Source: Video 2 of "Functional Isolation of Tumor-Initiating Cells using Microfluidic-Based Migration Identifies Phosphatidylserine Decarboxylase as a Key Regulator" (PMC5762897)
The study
The authors load human breast cancer cells (SUM159 and MDA-MB-231 lines) at the entrances of narrow microchannels, let them migrate toward serum, and compare cells by how far they move. They also test the mitochondrial enzyme PISD by overexpressing it as an mCherry fusion; controls express mCherry alone.

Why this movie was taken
It is one of two movies (Videos 2 and 3) cited for the comparison of control and PISD-overexpressing cells. The caption does not say which line or condition this file shows; it may be control or PISD cells. Single transmitted-light view in grey, no fluorescence. The wide horizontal channel at top is apparently the loading channel; below are parallel migration channels (30 µm wide, 5 µm high, 1 mm long), with serum supplied from their far end, apparently below the frame. The printed clock runs from 00:00 to 24:30, read as hours:minutes. The bottom strip and "Bandicam" label come from screen recording; the strip's time scale does not clearly match the clock. Scale bar length not stated.

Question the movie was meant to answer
Do these cells enter and move along the channels, how far, and how much do individual cells differ?

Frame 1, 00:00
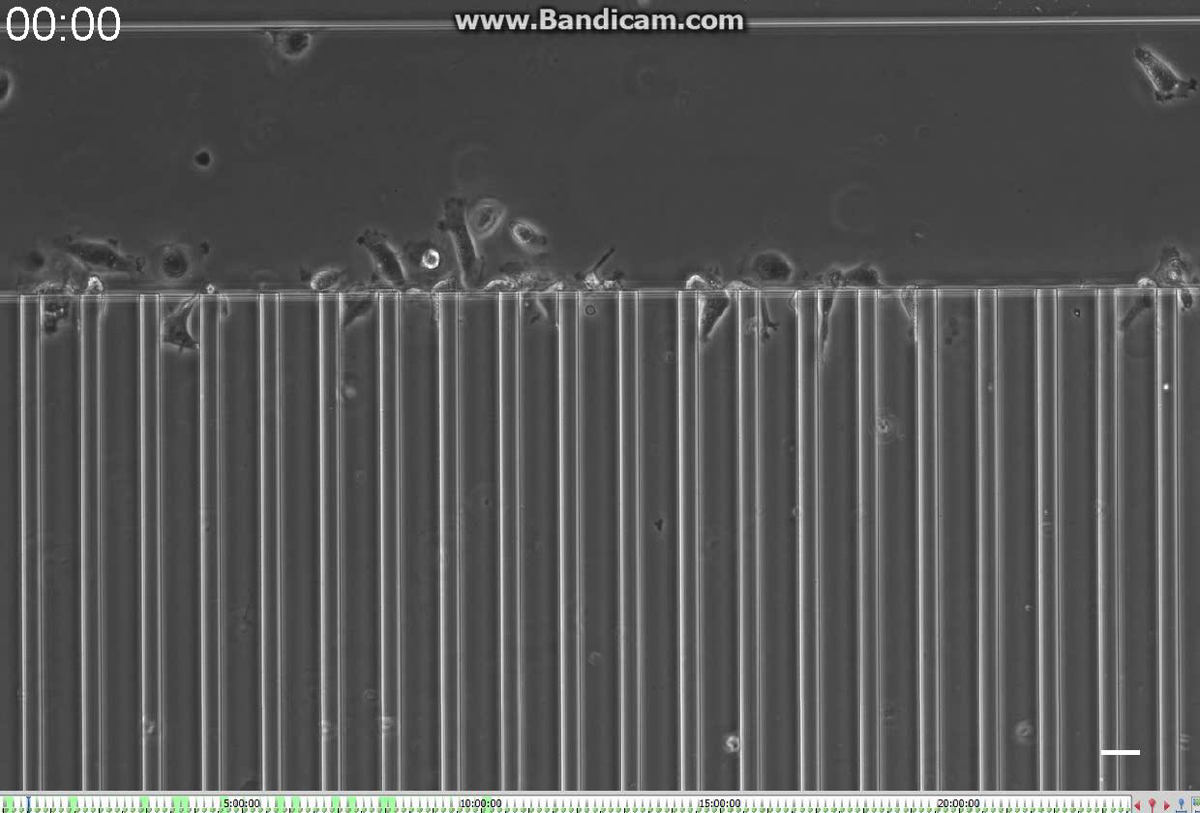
These breast cancer cells are adherent, mesenchymal-like migrators, and the device asks each one to leave an open chamber and crawl up a serum gradient through a channel 5 µm high. In such cells, growth factors and lipids in serum typically bias Rac-driven actin assembly toward the source, while adhesions supply traction and myosin pulls up the rear. The 30 µm width leaves room to spread sideways, but the low ceiling should flatten the cell body and nucleus, so entry probably demands deformation as well as direction. PISD makes phosphatidylethanolamine in the inner mitochondrial membrane; its overexpression tests whether mitochondrial state influences migration, though this file's condition is unknown.

At the clock's start, most cells crowd the channel mouths, which probably reflects loading more than chemotaxis. They have already attached: several are elongated with tapered ends, and a few have pushed a protrusion or much of their body just inside a channel. Others remain rounded and phase-bright, so they are weakly spread, dividing or dying; one frame cannot separate these. Beyond the entrances the channels hold no clearly spread cells, only small specks and faint rounded objects, giving a near-common starting line. The differences in shape and entry show that the population is already heterogeneous, but not yet who will migrate far.

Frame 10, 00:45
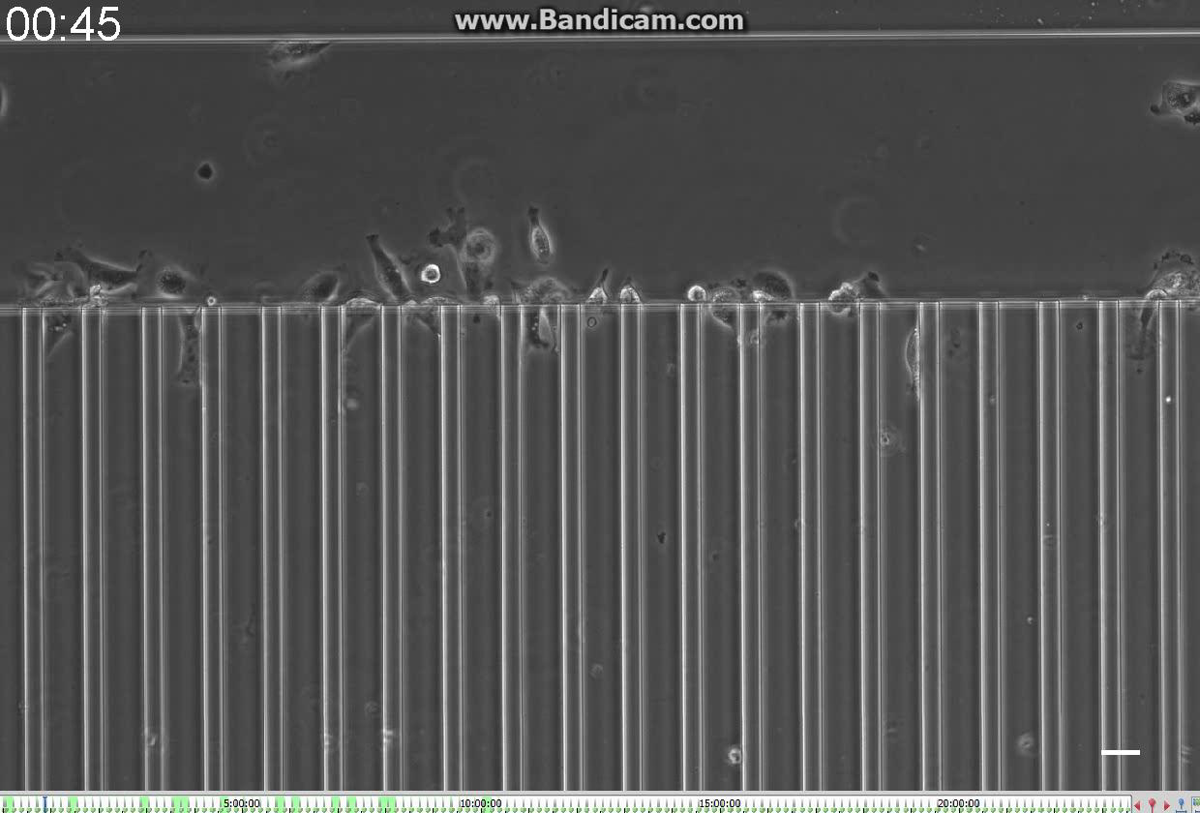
These cells are now sampling the channels, and the entrance is proving reversible: some commit while others pull back. The clearest entrant has drawn its whole body inside and crawls along one side wall, its rear free of the mouth. Another, already partly inside, narrows and advances by roughly half a channel width, while one near the middle widens a thin protrusion into a broad body. Probably their adhesions held long enough for myosin contraction to bring the rear and nucleus under the ceiling.

Two neighbours do the opposite: their long protrusions shorten and the cells draw back, rounding up at the entrance. Weak adhesion, strong contractility or a stalled nucleus could each explain this, so early protrusion does not ensure entry. In the open chamber, a rounded cell spreads into a spindle but extends away from the channels, so serum is not steering every cell here. The picture updates only twice over this interval, so briefer protrusion–retraction cycles could be missed.

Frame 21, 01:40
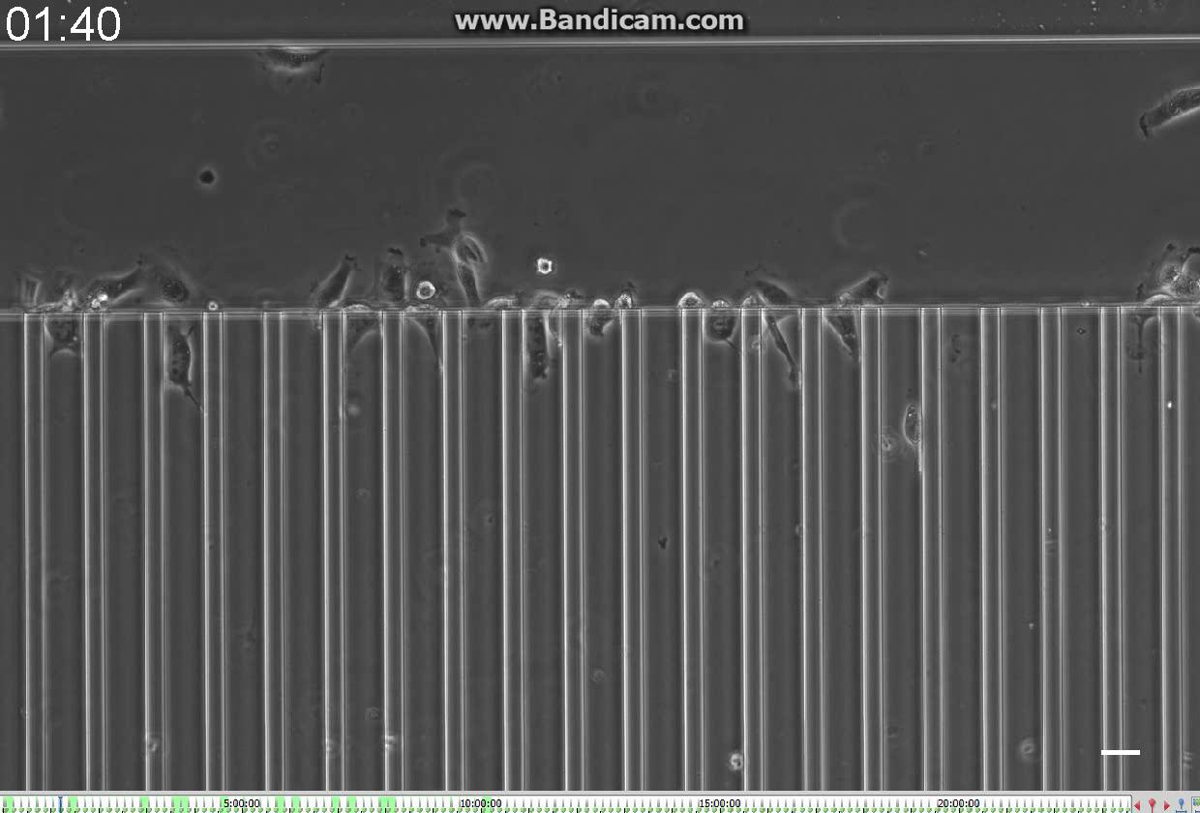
More cells are now committing to the channels, and the early leader keeps going. It sends a thin process ahead along the side wall, then its body catches up, gaining about one and a half channel widths, roughly 45 µm. That sequence suggests actin-driven extension and adhesion at the front, followed by myosin-driven body transport. Because the picture is refreshed unevenly, I wouldn't infer acceleration.

A second cell has cleared the mouth and points a fine process deeper, so its rear has detached. Near the middle, one broad cell first sends in a ragged front, then a slender arm across the channel, while a neighbour drives a pointed front inward. Serum gradients and confinement could both favour this alignment. Bodies that remain at the mouth are not yet committed.

In the loading chamber, the spindle cell rounds up and turns phase-bright. Mitotic rounding or loss of adhesion could explain it; no division is visible.

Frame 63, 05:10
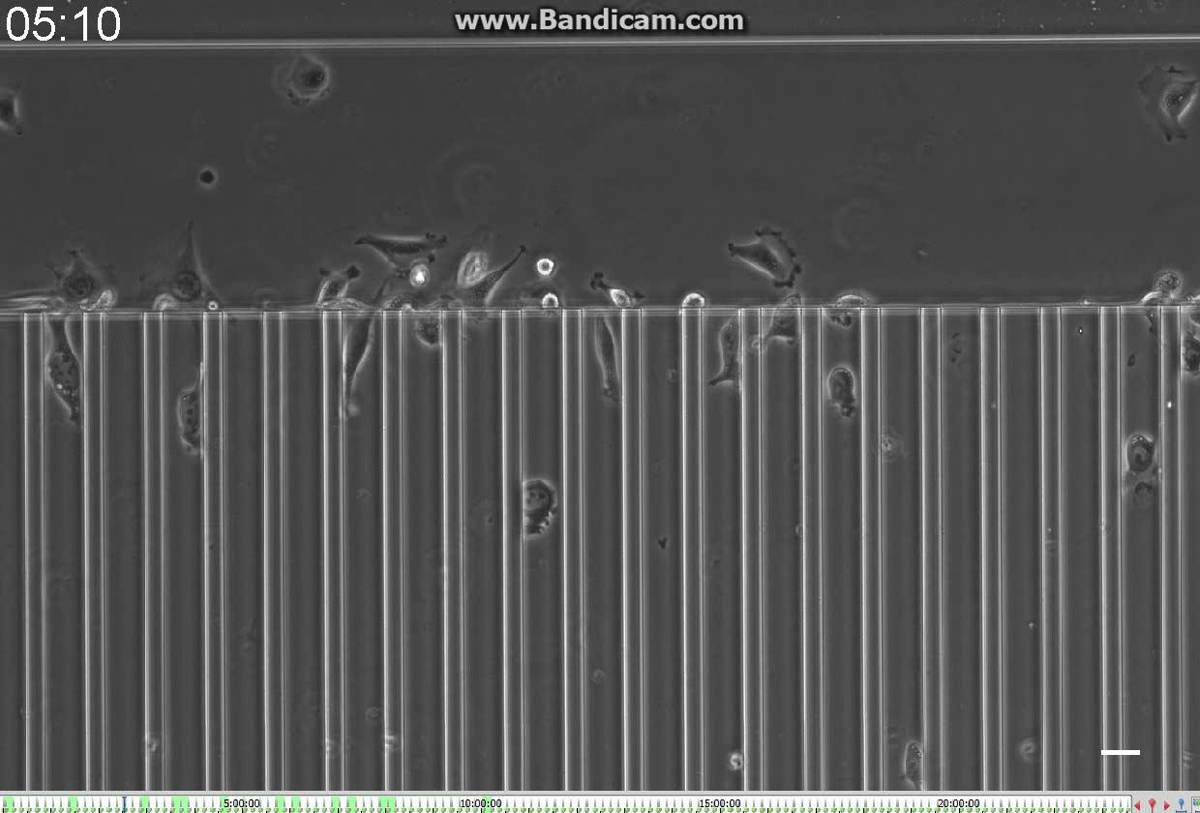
These cells are now separating by persistence as well as entry. Over 3.5 h the leader covers about eight channel widths (roughly 240 µm, near 70 µm/h) without visibly turning back, keeping a slim body against one side wall. The middle-channel entrant makes about half that, alternating between a drawn-out body with a forked front and a compact, ragged one, as expected if protrusion outruns contraction and the rear then catches up. An early entrant nearer the left gains only about 45 µm. With similar geometry and presumably similar gradients, cell-intrinsic differences in adhesion, contractility or energy supply probably contribute.

Entry remains reversible. One chamber cell drives a long arm inside, then withdraws it within about half an hour. Another, fully inside, rounds up and stalls for over an hour before elongating slightly and edging forward, so pausing isn't failure.

A small phase-bright chamber cell stays round throughout without a clear division, making mitosis unlikely and poor attachment or death more plausible.

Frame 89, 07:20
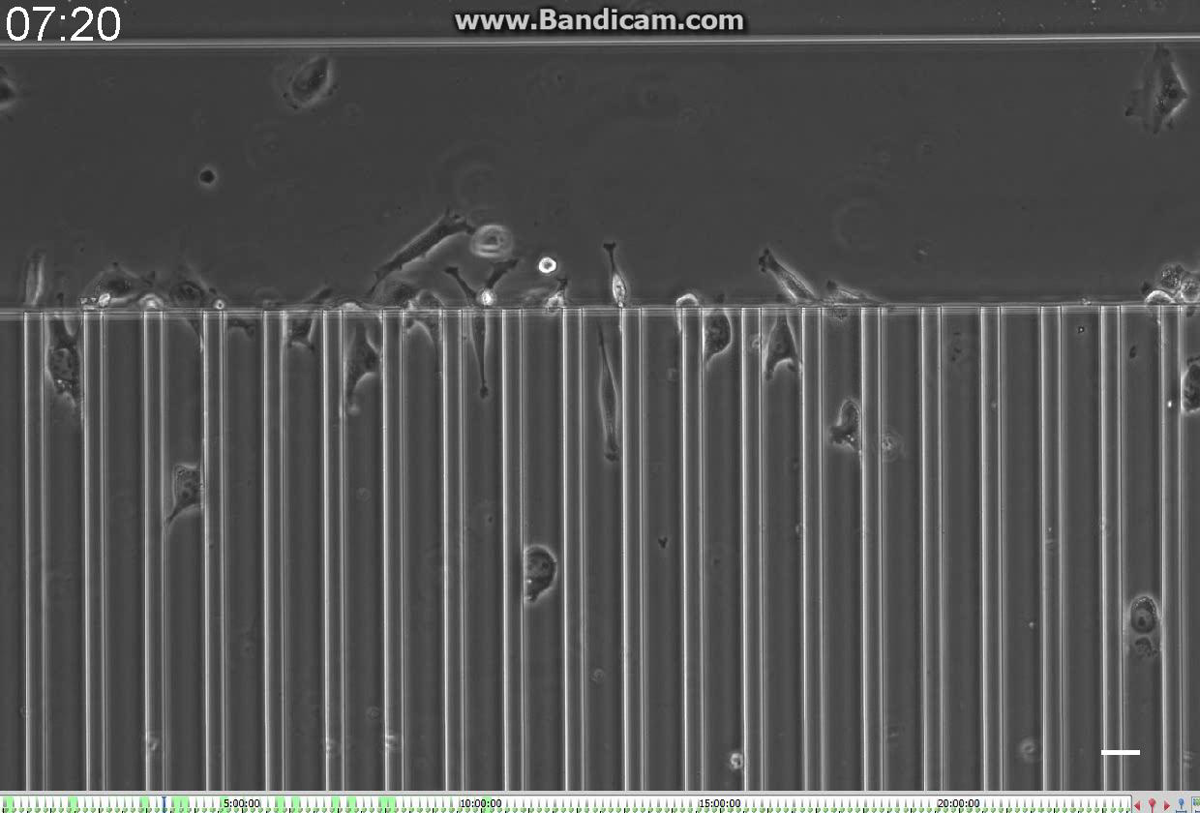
These cells mostly differ now in how well they turn protrusion into body movement. The leader shows only its rear rim by 05:35 and is gone toward the serum end by 06:00, so its final distance can't be measured. A cell near the right edge becomes the fastest in view, advancing about four channel widths (roughly 120 µm, near 55 µm/h) while staying compact. The middle-channel cell, hugging its wall, gains only about 45 µm, with its shape changing as it goes.

One entrant right of middle shows the opposite outcome: it drives a long, thin front along the wall by about 06:35, then shortens into a compact body still near the mouth. Its front adhesions probably failed to hold against contraction, although a poorly deforming nucleus could also stall it. The slender cell nearby gains about 45 µm and pulls its rear farther from the mouth.

A Y-shaped chamber cell extends a growing arm into a channel while other arms stay outside. Those competing attachments could delay its entry.

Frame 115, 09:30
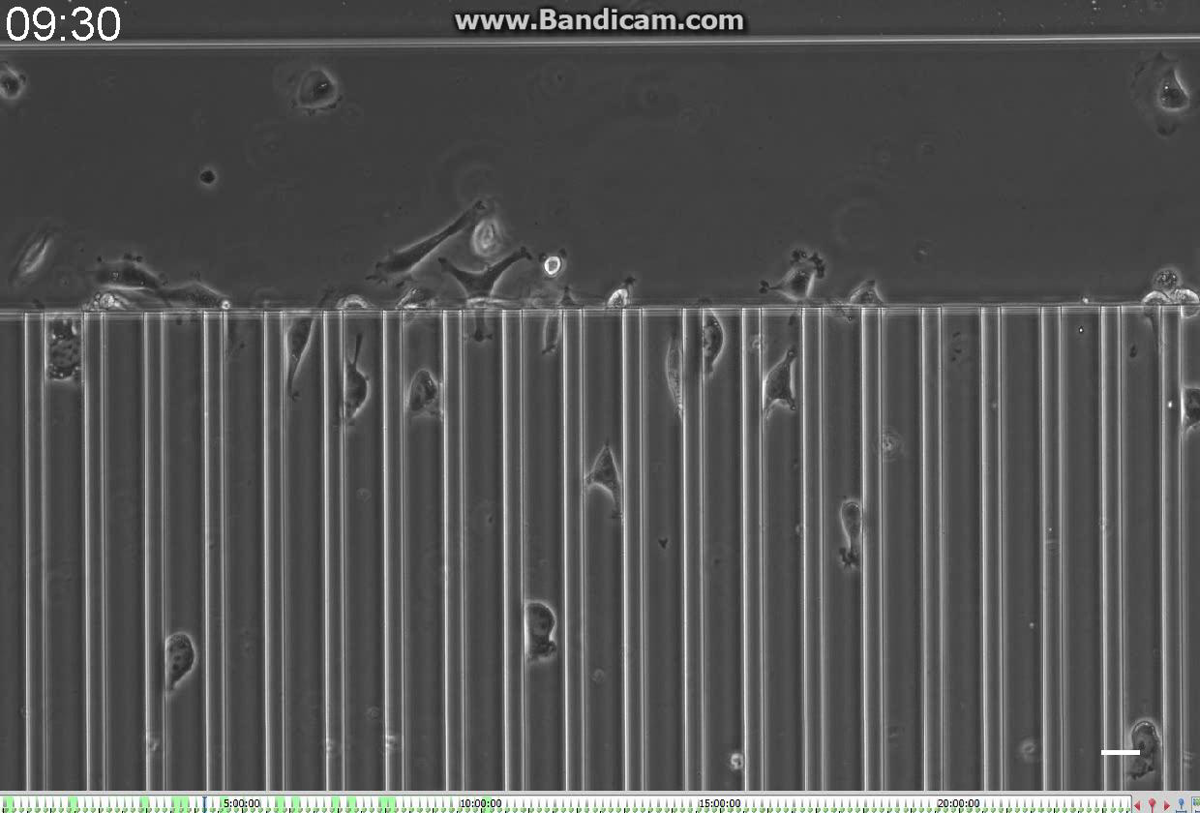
Persistence keeps changing rank among the cells already inside, so early speed is a poor predictor of later progress. An entrant nearer the left now moves fastest, going from drawn-out to compact and covering about four channel widths (roughly 120 µm, near 55 µm/h). The right-edge cell makes about 90 µm, while the middle-channel cell changes shape repeatedly for only about 40 µm.

Two cells show the crawling cycle clearly. The slender cell pulls in its long tail, so its rear travels about twice as far as its front, probably as adhesions release under myosin contraction. The cell right of it stretches by 09:10, then shortens with its front still ahead, a net gain of about 75 µm.

The Y-shaped cell retracts its channel arm in steps, from about 60 µm to under 30 µm by 07:50 and to a short stub by 08:40. It then regrows a stubby, branched tip about 20 µm deep while its other arms spread in the chamber, supporting competing attachments. Nearby, one cell completes entry, and a rounded one at another mouth appears to slip in along the wall, so rounding doesn't necessarily mean failure.

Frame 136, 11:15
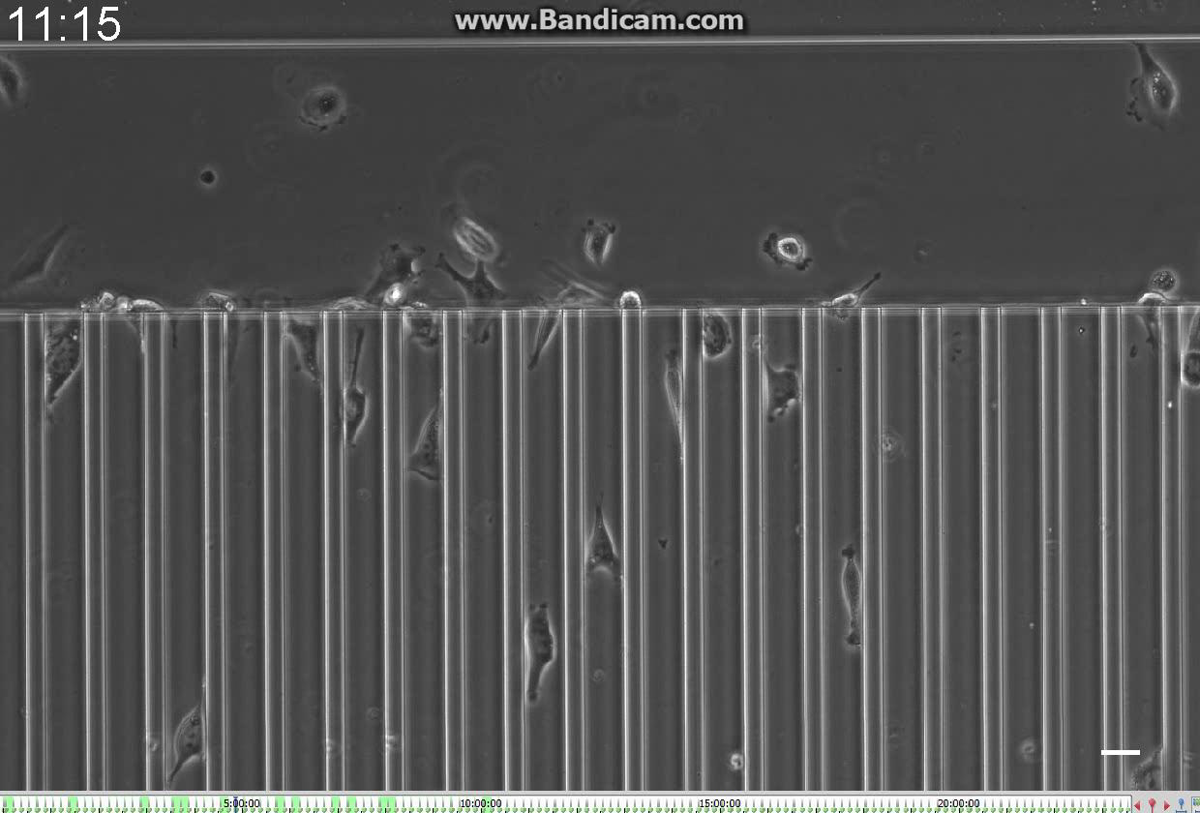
Inside the channels, these cells are now converging on a slower pace, with shape change far outrunning net travel near the mouths. The slender cell and its neighbour to the right each gain about 50 µm (near 30 µm/h), as does the fast left entrant, which has roughly halved its speed. The middle-channel cell's body moves only slightly. The slender cell keeps a two-pronged front and a tail that shortens and reappears, suggesting repeated myosin-driven retraction against rear adhesions.

The right-edge runner nearly leaves view, but its smooth, rounded rear rim is still there at 10:25. That rim turns ragged by 10:50, and by 11:15 it has become a process reaching back toward the loading chamber. This cell is probably converting its old rear into a new front, so a polarity reversal seems to be starting.

Near the entrances, one cell extends a ragged front and withdraws it without advancing; another retracts, then re-extends. Such cycles fit weak front anchorage, although slow nuclear passage remains possible.

In the chamber, one cell releases the entrance and rounds up, while a small rounded cell spreads and crawls. If that is the round cell noted at 05:10, death is ruled out.

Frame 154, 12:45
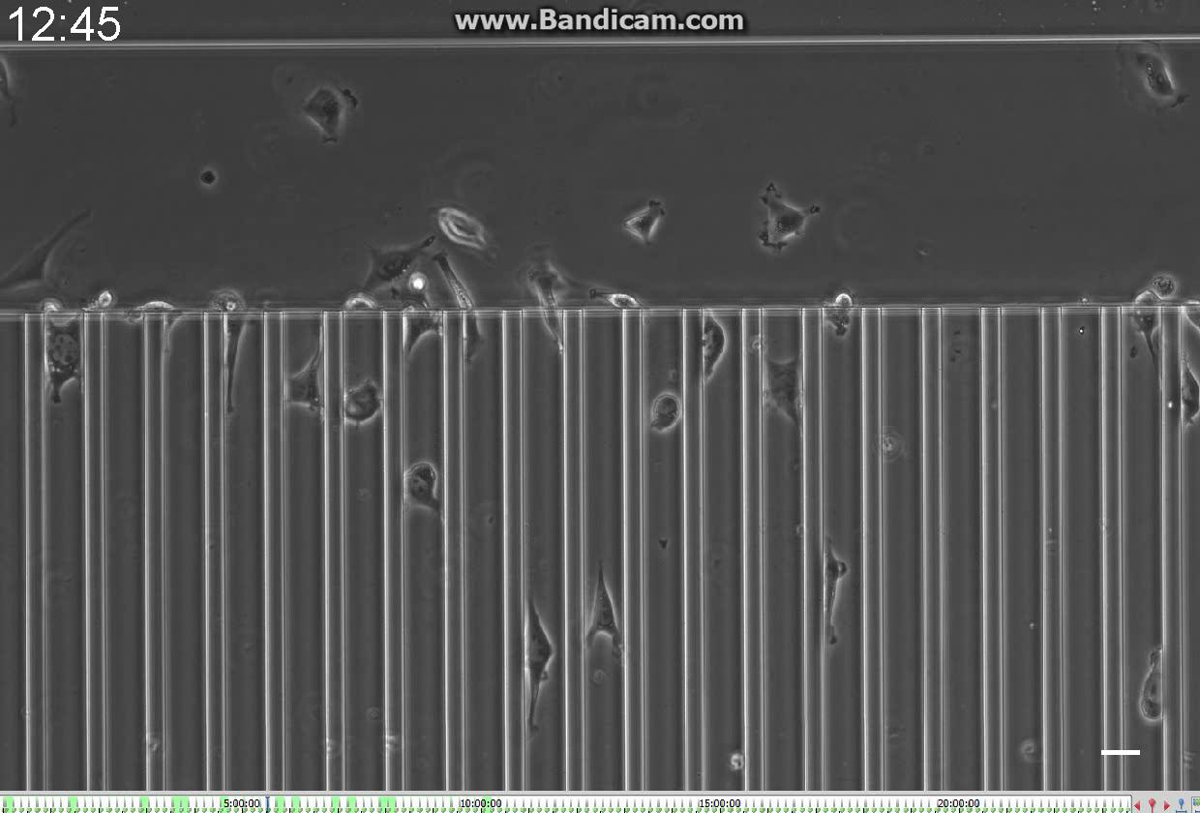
Direction itself is proving reversible: the right-edge runner, whose rear never quite left view, comes fully back and crawls roughly 50 µm toward the loading chamber, led by the process seen at 11:15. A front-rear polarity flip or a weak local gradient could explain it; in other narrow channels some breast cancer cells also turn round, there at a taper (PMC3112217). The fast left entrant keeps going, shows only its rear rim at 12:20 and is gone by 12:45.

The two-pronged cell remains persistent, gaining about 50 µm behind its forked front. The next migrating cell to its right instead contracts by 12:00, then re-extends along the opposite wall with almost no net gain, so repolymerizing a front doesn't guarantee travel. Two shallower cells pull in long processes: one rounds up and stalls, while the other brings its rear forward although its front recoils.

The Y-shaped cell extends a channel arm again, then loses a competing chamber arm and becomes a spindle across the mouth. Consolidating traction into one axis probably favours entry. Several rounded chamber cells spread again, so their rounding was temporary.

